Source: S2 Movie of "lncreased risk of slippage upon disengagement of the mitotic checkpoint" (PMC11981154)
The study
The authors combine mathematical models with single-cell imaging of budding yeast (Saccharomyces cerevisiae) to study how cells leave a mitotic arrest imposed by the mitotic checkpoint. Cells in a microfluidic chamber are arrested in G1 with alpha-factor, released into nocodazole, which depolymerizes microtubules, and the drug is washed out at 180 min.

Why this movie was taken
It is a single-cell example, wild type, from the washout experiment. Top row: REF (transmitted-light reference), Clb2-mCherry (orange; mitotic cyclin, degraded through APC/C-Cdc20), Mad2-GFP (purple; its localization at kinetochores reads out checkpoint signaling) and Merge, with a scale bar of unstated length. Below, a graph against minutes from G1 release shows Clb2 signal (orange, left axis) and Mad2 localization index (purple, right axis). Horizontal line 'thr': threshold for calling Mad2 localized, set from G1 values. Dotted line 'w/o': washout. Points look about 10 min apart; the axis ends at 300 min. A printed heading gives the authors' own classification of the cell.

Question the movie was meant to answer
How do Mad2 localization and Clb2 level change over time in this cell, and how are they related after washout?

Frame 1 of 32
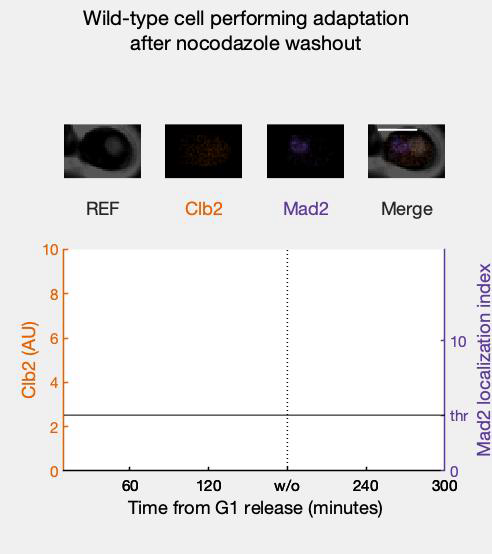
This budding yeast cell is at the start of the experiment, near its release from alpha-factor arrest in G1, with its mitotic machinery still essentially off. Clb2-mCherry is only a faint, diffuse haze with no nuclear concentration, as expected in G1, when APC/C-Cdh1 destroys the cyclin and its transcription is low. Mad2-GFP forms a weak, broad patch beside the large round body, probably the vacuole. This patch is probably the nucleus, since in other work Mad2 without checkpoint signaling sits at nuclear pores; it is not a compact kinetochore focus. The cell tapers toward one end, perhaps a remnant of pheromone-induced polarized growth, and no clear bud is visible.

Once the cell enters mitosis in nocodazole, kinetochores without microtubules should recruit Mad2 and catalyze the mitotic checkpoint complex, which inhibits APC/C-Cdc20. Clb2 and securin are then spared, holding the cell before anaphase. Washout lets microtubules regrow, so attachment can silence the signal before Clb2 falls. Alternatively, the cell can adapt, degrading Clb2 while Mad2 is still localized. The heading assigns this cell to adaptation, but the graph is still empty; the order of Clb2 loss and Mad2 delocalization after washout will be the test.

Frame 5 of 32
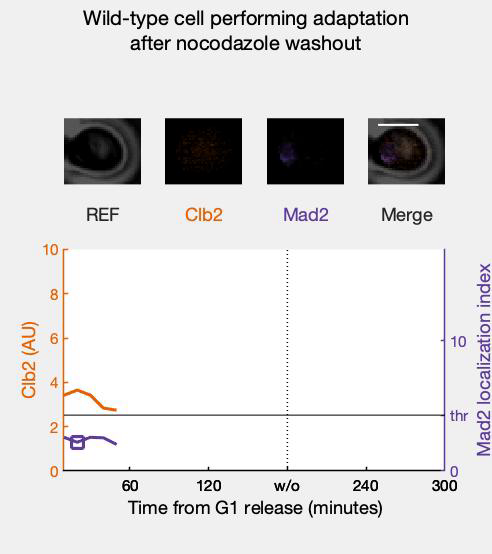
The cell has not yet engaged the mitotic checkpoint. By about 50 min after release, it is probably still between G1 exit and S phase, before mitotic cyclin builds up. The Mad2 index stays near 2, well below threshold, and Mad2-GFP remains a weak, broad patch with no bright focus. This fits nuclear-envelope Mad2 rather than recruitment to unattached kinetochores. Nocodazole alone is therefore not enough to produce the signal this early; in other work, Mad2 recruitment also needs Mps1 to phosphorylate the kinetochore protein Spc105.

Clb2 rises marginally to about 3.6 at 20 min, then slips to about 2.8 and begins to level off, while its image stays diffuse. Residual APC/C-Cdh1 activity or dilution by growth could explain the dip, but so could bleaching or changing autofluorescence at so weak a signal. It is not mitotic exit, because Clb2 has not yet accumulated. No bud can be made out clearly.

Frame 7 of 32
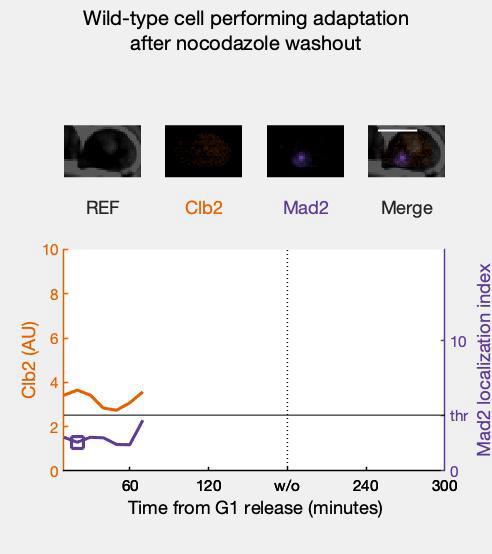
The cell is beginning to recruit Mad2 to kinetochores, the first sign that the checkpoint is engaging, about 70 min after release. Mad2-GFP was still a broad, lobed patch at 60 min. Ten minutes later it has a compact bright focus within a dimmer halo, probably a cluster of unattached kinetochores against the remaining nuclear pool. The localization index jumps from about 2 to nearly 4, just under threshold, so by the authors' criterion Mad2 is not yet localized. One point cannot show whether the change will last. A small dark body also appears beside the mother at the edge of the view, where none was seen at 60 min. It is probably an emerging bud, which would place the cell past Start, but too little of it shows to be sure.

Clb2 has turned upward, from about 2.7 at 50 min to 3.5, which argues against bleaching alone as the cause of the earlier dip. Synthesis probably now outpaces loss as APC/C-Cdh1 is switched off and the mitotic gene cluster turns on. However, Clb2 is only back to its starting level and still looks diffuse, so arrest at high cyclin is not established. Its rise starts before the Mad2 jump, so checkpoint protection is unlikely to have started it.

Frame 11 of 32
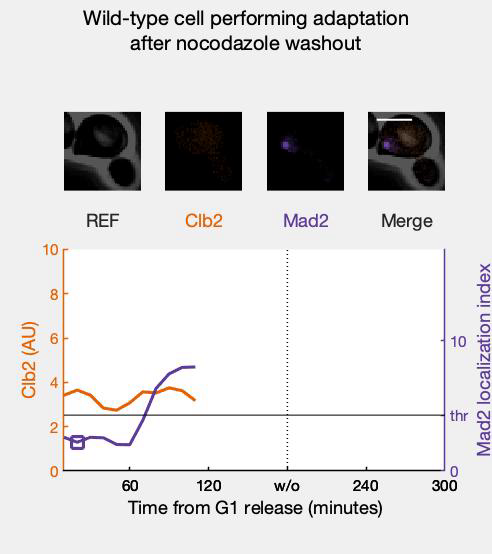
The cell has now engaged the checkpoint by the authors' criterion. Mad2's index crosses threshold by 80 min, climbs to about 8 by 100 min and then levels off, while Mad2-GFP condenses into one bright focus beside a dimmer remnant. Recruitment may be slowing because the clustered unattached kinetochores are approaching full Mad2 loading, though the index alone cannot show this. The focus stays in the mother, as expected without microtubules to pull the nucleus toward the bud.

Clb2 has not followed. It hovers around 3.5 to 3.75, then dips to 3.2 at 110 min, still diffuse, so its upturn at 60 to 70 min did not lead into sustained accumulation. Mad2 is therefore recruited before Clb2 accumulates, plausible because yeast kinetochores normally hold microtubules for most of the cycle.

The body that first showed beside the mother at 70 min, and that has enlarged at the edge of the view since, is now seen whole and is probably the bud. Its average Clb2 signal is only about half the mother's, so including it in the measured area lowers the cell's average. The mother also dims slightly between 100 and 110 min. Most of the dip could therefore be averaging and weak signal rather than renewed Clb2 degradation.

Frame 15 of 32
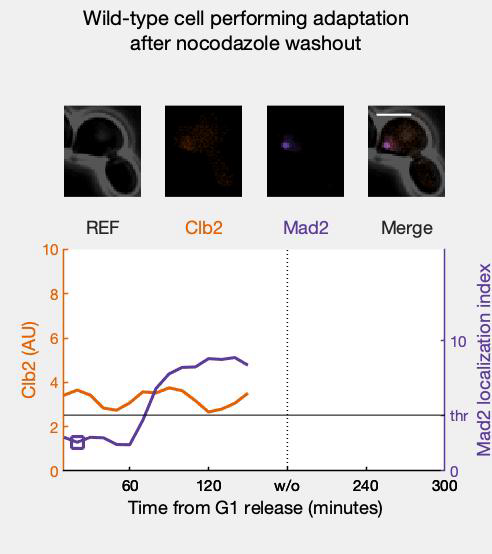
The cell holds its checkpoint signal in nocodazole while Clb2 finally begins to build up. After bottoming out near 2.7 at 120 min, Clb2 climbs at a quickening pace to about 3.5 at 150 min. The whole-cell level only matches its early values, but the distribution is new: Clb2 now concentrates around the Mad2 focus, probably in the nucleus, where mitotic Clb2 largely resides in other work. Synthesis now probably outpaces loss, with checkpoint inhibition of APC/C-Cdc20 helping to spare the new cyclin.

The small body keeps enlarging against the mother, supporting its identity as the bud. Clb2 therefore rises despite dilution by growth, which favours real accumulation over a measurement effect.

Mad2 stays compact in the mother, its index reaching about 8.7 before easing to 8.2, still nearly twice threshold. With drug present and Clb2 rising, that dip is not evidence of silencing; washout is still 30 min away.

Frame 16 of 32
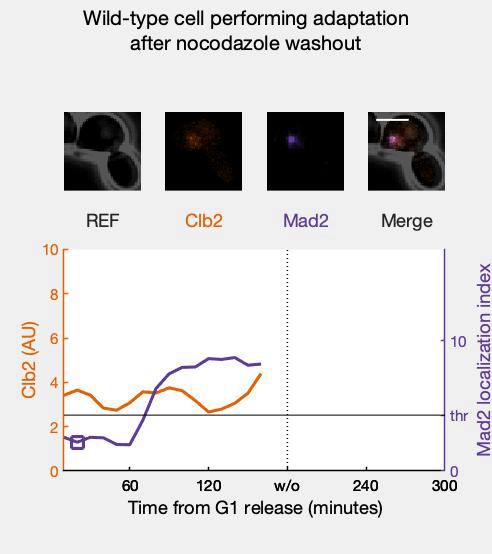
The cell is now accumulating Clb2 in earnest, building a mitotic state behind an already established checkpoint. Clb2 climbs from about 3.5 to 4.35 in ten minutes, roughly twice the previous step, and for the first time exceeds its early maximum of about 3.75. This removes the doubt that the rise merely restored the starting level. Clb2 brightens most where Mad2 sits, strengthening the case for nuclear accumulation, with only a faint haze in the bud.

Mad2 stays in one compact focus in the mother and its index holds near 8.2, so the previous small dip did not continue. Because kinetochore Mad2 is steady while Clb2 accelerates, added checkpoint recruitment probably does not drive the acceleration. A likelier cause is positive feedback: in other work, Clb2-Cdk1 promotes transcription of its own gene cluster and helps keep Cdh1 inactive, while the checkpoint restrains APC/C-Cdc20.

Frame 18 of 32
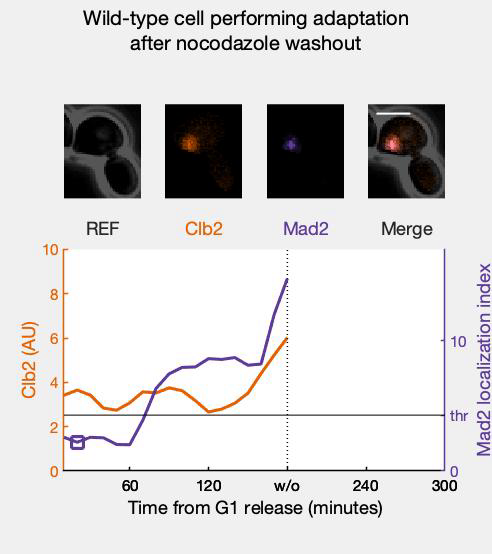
The cell reaches washout deep in its arrest, with Mad2 localization strengthening and Clb2 still accumulating. Mad2's index jumps from about 8.2 to nearly 12 and then to about 14.7, so the earlier plateau probably did not mark full Mad2 loading at kinetochores. This second rise starts after Clb2 had already accelerated. In other work, yeast cdk1 mutants are defective in the checkpoint and Cdk1 acts on Bub1 and Mps1, upstream of Mad1-Mad2 recruitment (PMC6993828), so rising mitotic kinase activity may promote recruitment. The images cannot confirm this, because the Mad2 focus has been at the top of the display range since about 80 min and further brightening would not show. Loss of the pool around it could also raise the index.

Clb2 climbs from about 4.35 to 6.0, now at a steady rather than quickening pace. It forms a distinct patch overlapping Mad2 while the bud stays faint, as expected if the undivided nucleus remains in the mother. APC/C therefore appears well restrained. Both rises precede any effect of drug removal; neither silencing nor adaptation is visible yet.

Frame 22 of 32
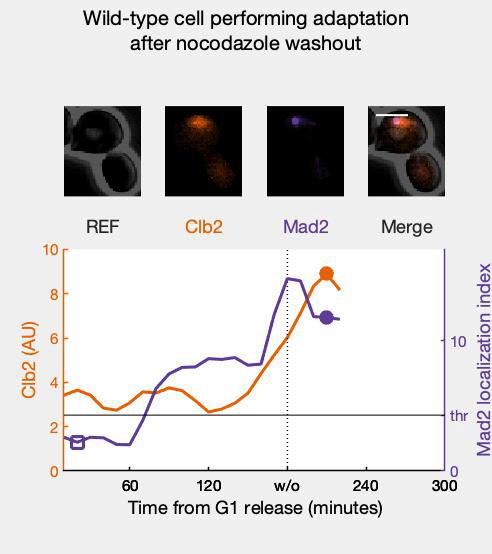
The cell now seems to be starting to leave mitosis with its checkpoint signal still on. Clb2 climbs to about 8.9 at 210 min, slowing just before the peak, then falls to about 8.2. The authors' filled markers coincide with this peak. One falling point is slim evidence, but renewed APC/C activity would explain it.

Before Clb2 turns, the nucleus changes shape. At 200 min the compact Clb2 patch becomes a crescent along the mother's vacuole, and a fainter part of Mad2 spreads along it around a still-bright focus. Mad2's index drops in this same step, from about 14.5 to 11.8, then holds near 11.7, more than twice threshold. Redistribution along a stretching nucleus may therefore explain the drop as well as attachment of some kinetochores to regrowing microtubules. By the threshold criterion the exit fits adaptation.

By 210 min faint Mad2 runs through the neck into the bud, and the bud's average Clb2 rises by about 70 percent. The nucleus has probably extended into the bud on new microtubules, perhaps in anaphase. The bright Mad2 focus and most of the Clb2 instead lie at the mother's end away from the bud, so unattached kinetochores may have been left in the mother.

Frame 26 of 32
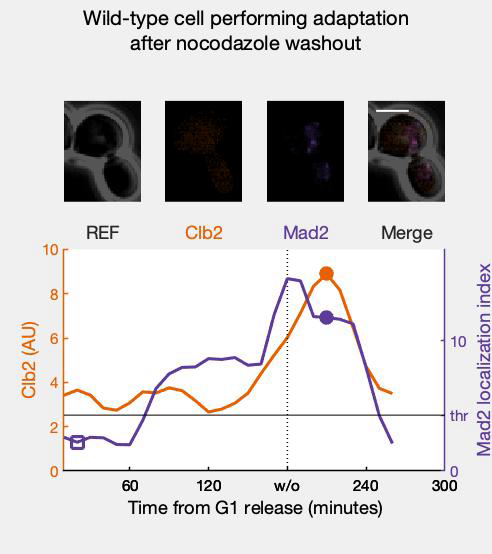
The cell has left mitosis, losing most of its Clb2 before its checkpoint signal falls below threshold. Clb2 drops fastest from 220 to 240 min, from about 8.2 to 4.7, then levels off near 3.5, its early background. Mad2's index is still about 11 at 230 min and 8 at 240 min, reaching threshold only around 250 min and its G1 level by 260 min. That order supports adaptation: APC/C-Cdc20 probably became active despite residual signaling, although the earlier partial Mad2 decline means weakened inhibition may have helped.

The nucleus appears to divide: at 230 min Mad2 threads through the neck and Clb2 gathers at the bud's far end, then Mad2 resolves into separate mother and bud patches. The mother's focus persists to about 240 min, perhaps marking unattached kinetochores, before fading. Its late loss is probably partly a consequence of exit, since in other work falling Cdk1 and Mps1 activity shuts down checkpoint recruitment; continued attachment could also contribute.

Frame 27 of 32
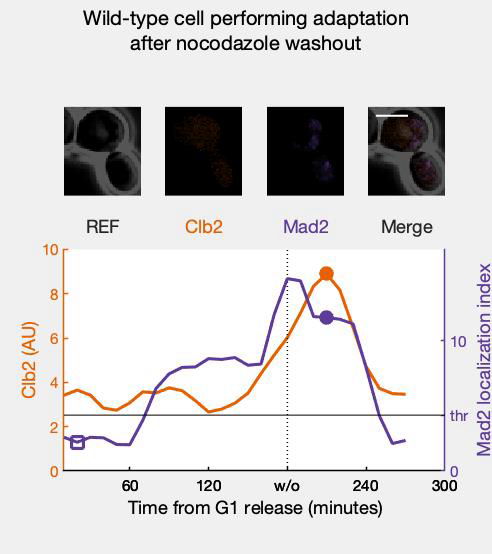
The cell has settled into a post-mitotic, G1-like state, with little further change. Clb2 stays near 3.5 and is evenly faint in mother and bud, so its loss has run its course. APC/C-Cdh1 probably now keeps the cyclin low, as in G1 of other cells, and much of the remaining signal may be background.

Mad2's index stays well below threshold, near 2.3; its slight uptick is no larger than the early G1 fluctuations. A small bright spot still visible in the mother's patch at 260 min is no longer distinct, leaving a dim, lobed patch there and a broader one in the bud. This fits Mad2 back at the nuclear envelope of two separate nuclei. The quiet checkpoint does not prove that every kinetochore attached correctly, since low Cdk1 activity would itself limit Mad2 recruitment. Whether mother and bud have completed cytokinesis cannot be judged here.

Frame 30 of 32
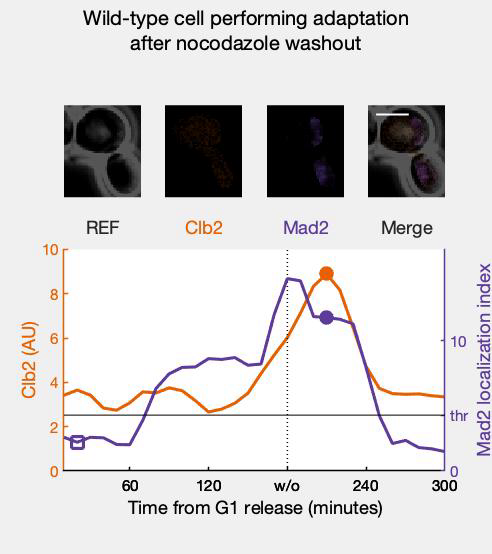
The cell stays out of mitosis through the end of the record, with no sign that the checkpoint re-engages. Mad2's index eases from about 2.3 to 1.5, reversing the small uptick and ending slightly below its early G1 values of 2 to 2.6. Mad2 itself is not fading: the bud's patch brightens and widens, its summed signal rising by roughly half between 270 and 300 min, while the mother's patch stays dim and roughly constant, a thin band along the vacuole with slightly brighter ends. The lower index therefore probably reflects Mad2 spread over two nuclei rather than bleaching. The daughter nucleus may be importing or making Mad2 as it re-forms its envelope pool, though movement into focus could also brighten it.

Clb2 drifts only from about 3.45 to 3.35 and stays diffuse, so no new mitotic cyclin program has begun. APC/C-Cdh1 probably still holds it down.

Overall, Clb2 peaked at 210 min, about 40 min before Mad2 reached threshold, supporting adaptation. However, Mad2's partial drop by 200 min means reduced signaling may have helped, although stretching of the nucleus could also account for that drop. Single-cell timing cannot separate these causes.

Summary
Kinetochores without microtubules recruit Mad2, which helps form the inhibitor of APC/C-Cdc20 and so spares Clb2 and blocks anaphase. This cell began G1-like, with diffuse Clb2 and weak Mad2 probably at the nuclear envelope. At 70 min Mad2 condensed into a focus and a bud began to show beside the mother; Mad2 crossed threshold by 80 min, with its index reaching about 8 by 100 min. Clb2 stayed low, bottomed near 2.7 at 120 min (partly because the dim bud entered the measured cell), then accumulated around the Mad2 focus, probably in the nucleus. Mad2's index rose again from 160 min to about 14.7 at washout (180 min). It fell to about 11.8 at 200 min, as the nucleus apparently stretched into a crescent within the mother, while Clb2 kept rising to about 8.9 at 210 min. By then Mad2 and Clb2 had extended into the bud. Clb2 declined to 4.7 by 240 min, as expected from APC/C activity, while the nucleus appeared to divide. Mad2 reached threshold near 250 min. By 260–300 min Clb2 and the Mad2 index were low, with separate Mad2 patches in mother and bud; the bud's patch brightened.

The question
After washout, Clb2 rises for 30 min, peaks at 210 min and then falls while Mad2 is still at more than twice threshold. Mad2 becomes delocalized about 40 min after the Clb2 peak, when most Clb2 is already gone. Frames 22 and 26 show this, and frame 30 confirms that both stay low. The authors' example of a cell satisfying the checkpoint (S1 Movie) gives the contrast: its Clb2 also peaks at 210 min, but its Mad2 index has already dropped below threshold, to about 2, by then. The movie answers the timing clearly: by the threshold criterion, this cell adapts. It answers the causal relation only partly. Mad2's index dropped partially before Clb2 turned, so weaker signaling may have helped release APC/C-Cdc20, but spreading of Mad2 along the stretching nucleus could lower the index too. The later Mad2 loss may be a consequence of exit. One cell sampled every 10 min cannot separate these.

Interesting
1. Mad2 was localized 40 min or more before sustained Clb2 accumulation began, and the S1 cell shows a similar lag. The checkpoint may engage before mitosis is established, perhaps sustained by other cyclins. The order is clear, though the weak Clb2 signal may hide early synthesis. Image Clb2 with a spindle pole marker, and test cells lacking Clb5 or Clb2.

2. Mad2's index nearly doubled between 160 and 180 min, still in drug, after Clb2 accelerated. Clb2-Cdk1 may strengthen recruitment; in other work Cdk1 supports the checkpoint in yeast (PMC6993828). I am moderately sure the rise in the index is real, but the displayed focus is saturated, so the images cannot tell brighter kinetochores from loss of surrounding signal. Measure raw Mad2 and Bub1 against a kinetochore marker while inhibiting analog-sensitive Cdk1 during arrest.

3. A bright Mad2 focus stayed in the mother until about 240 min while the nucleus appeared to divide, and the bud first received less Clb2 than the mother kept. In the S1 cell the focus was gone when Clb2 split into two similar patches. Some chromosomes may have remained unattached and missegregated. I am only tentatively confident, because neither chromosomes nor microtubules are labelled. Track a tagged chromosome with tubulin and a kinetochore marker, then score the ploidy of mother and daughter.

